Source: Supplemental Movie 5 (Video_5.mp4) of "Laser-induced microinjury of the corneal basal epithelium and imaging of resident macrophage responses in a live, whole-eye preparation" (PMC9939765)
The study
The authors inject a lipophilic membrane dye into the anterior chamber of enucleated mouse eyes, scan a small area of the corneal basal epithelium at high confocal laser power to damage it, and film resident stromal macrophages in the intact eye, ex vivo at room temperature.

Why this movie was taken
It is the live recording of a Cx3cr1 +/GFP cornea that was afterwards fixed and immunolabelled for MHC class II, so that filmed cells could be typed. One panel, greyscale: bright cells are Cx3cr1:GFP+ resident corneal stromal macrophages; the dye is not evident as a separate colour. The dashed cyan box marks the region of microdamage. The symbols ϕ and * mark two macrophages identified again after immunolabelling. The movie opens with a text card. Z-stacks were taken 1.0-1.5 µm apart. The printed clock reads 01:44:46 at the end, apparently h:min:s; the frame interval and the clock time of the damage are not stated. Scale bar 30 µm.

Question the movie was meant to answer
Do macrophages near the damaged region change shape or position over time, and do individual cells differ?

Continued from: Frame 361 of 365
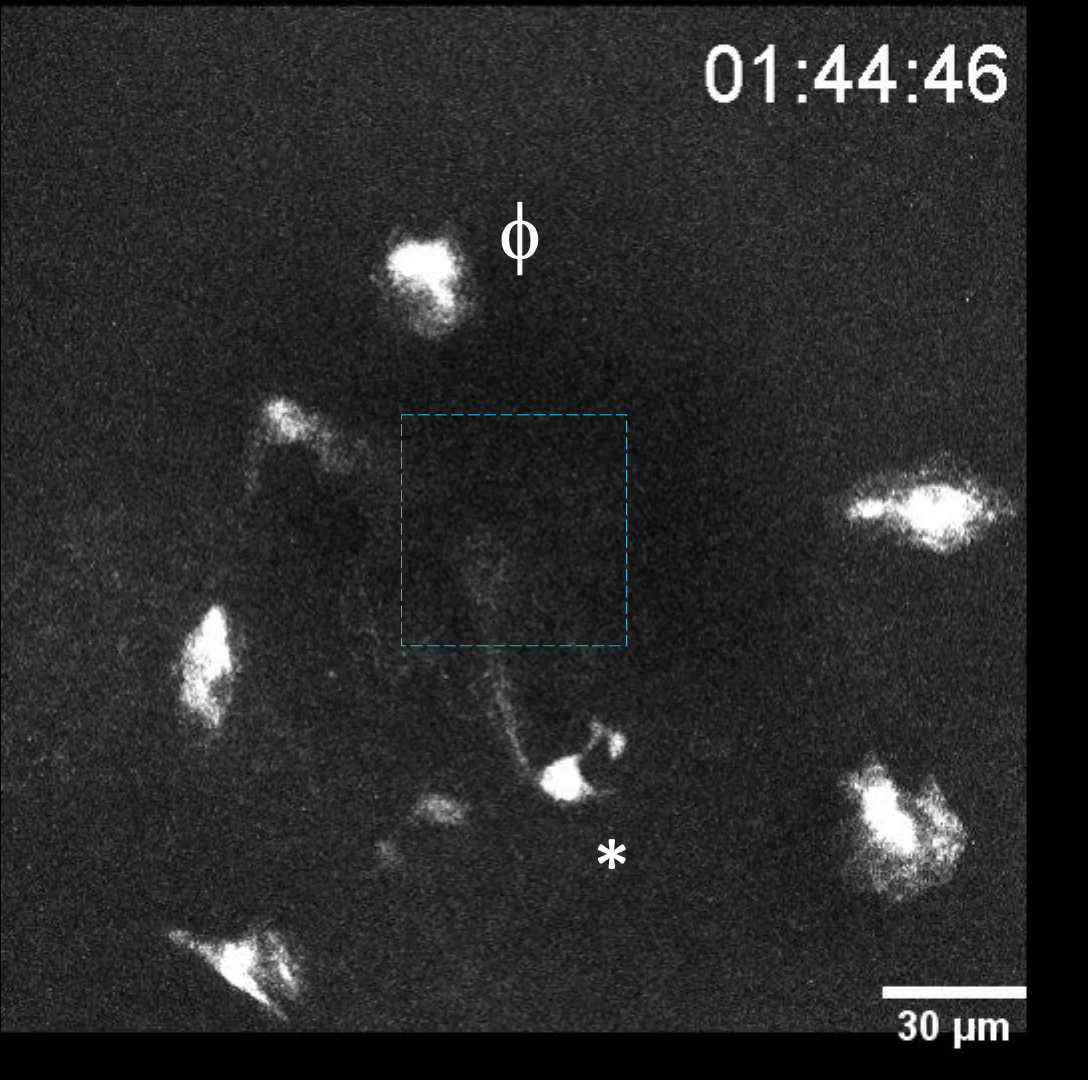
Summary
Resident macrophages probably survey the avascular corneal stroma with actin-driven processes while their bodies stay anchored in the matrix. In brain, ATP acting through P2Y12 directs microglial processes to a laser injury within 20 to 30 minutes [PMC7769883]; the signal here is unknown. At clock zero, the damaged patch still glowed faintly, which suggests recent injury, and \* already had two arms reaching toward it, whereas ϕ was compact. By about 19 minutes, one arm of \* had lengthened by about 20 µm and entered the box. It reached nearly 20 µm inside by 29 minutes and stayed close to that depth, with a lobed and then fan-shaped head, until about 59 minutes. Its front then advanced to about 25 µm, dipped by about 3 µm at 01:07, recovered, and stayed at roughly 24 to 27 µm to the end while the process became very dim. An unlabelled neighbour extended a strand to the box, then a fading veil intermittently inside it. A faint macrophage apparently sent a thin arched process toward the box early on, and faint membrane loops of unknown origin persisted beside the box corner from about 42 minutes. ϕ and the more distant cells kept remodelling without a sustained reach toward damage. No macrophage body visibly relocated.

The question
The movie answers partly. Macrophages near the damage change shape over time, mainly by remodelling processes, but their bodies do not migrate visibly. Individuals differ: \* enters the damaged area (frames 122 to 169), elaborates its tip (214) and maintains its reach (280 and 361), ending about 30 µm beyond its starting outline, while ϕ goes no more than about 8 µm beyond its own. Macrophages in the study's undamaged-cornea movie extend 3 to 7 µm in under an hour, so ϕ's remodelling is close to ordinary surveillance and the reach of \* is well outside it. The neighbour, at about 9 µm, is intermediate, so a strict responder/non-responder split may be too simple. Without a pre-injury baseline of these same cells, a sham-scanned control or depth information, the movie cannot prove that damage caused the reach of \*. Two typed cells also cannot show that MHC class II level explains the difference. In other work, mouse corneas already contain MHC class II-positive and -negative macrophages before injury [PMC5562841].

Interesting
First, the \* front advances in two steps, to about 20 µm by 29 minutes and to about 25 µm after one hour, and then holds. This could reflect a signal maximum or a barrier such as the basement membrane. I am fairly sure of the two depths and the hold, and unsure of movements of 2 to 3 µm around them, because the late tip is close to the noise. Faster volumetric imaging with labelled actin and basement membrane, plus a shifted injury site, could separate the explanations.

Second, the unlabelled neighbour sends a strand and then a veil toward the damage, but its entry is intermittent, and it also forms a thin process on its far side. It may be a weaker responder, or its thin membrane may leave the imaged depth. I am fairly sure of the veil, unsure of its response. The parent cell of the loops beside the box is equally open. Pre-injury filming, sham-scanned controls and MHC class II typing of many cells would test this.

Third, the \* process dims by about 70% between 40:18 and 01:44:46 while its reach persists, whereas ϕ and two more distant macrophages together dim by about a quarter, a figure that saturation may understate. Over the same period the background around the damage, out to about 50 µm, darkens to roughly three quarters of that in distant stroma, which does not happen in the undamaged cornea. Bleaching alone would not single out this region; scattering by injured or swollen tissue, a local depth shift or thinning of the process could. The dimming is clear; its cause is not. A reflectance channel, deeper stacks and a membrane-targeted reporter would help.

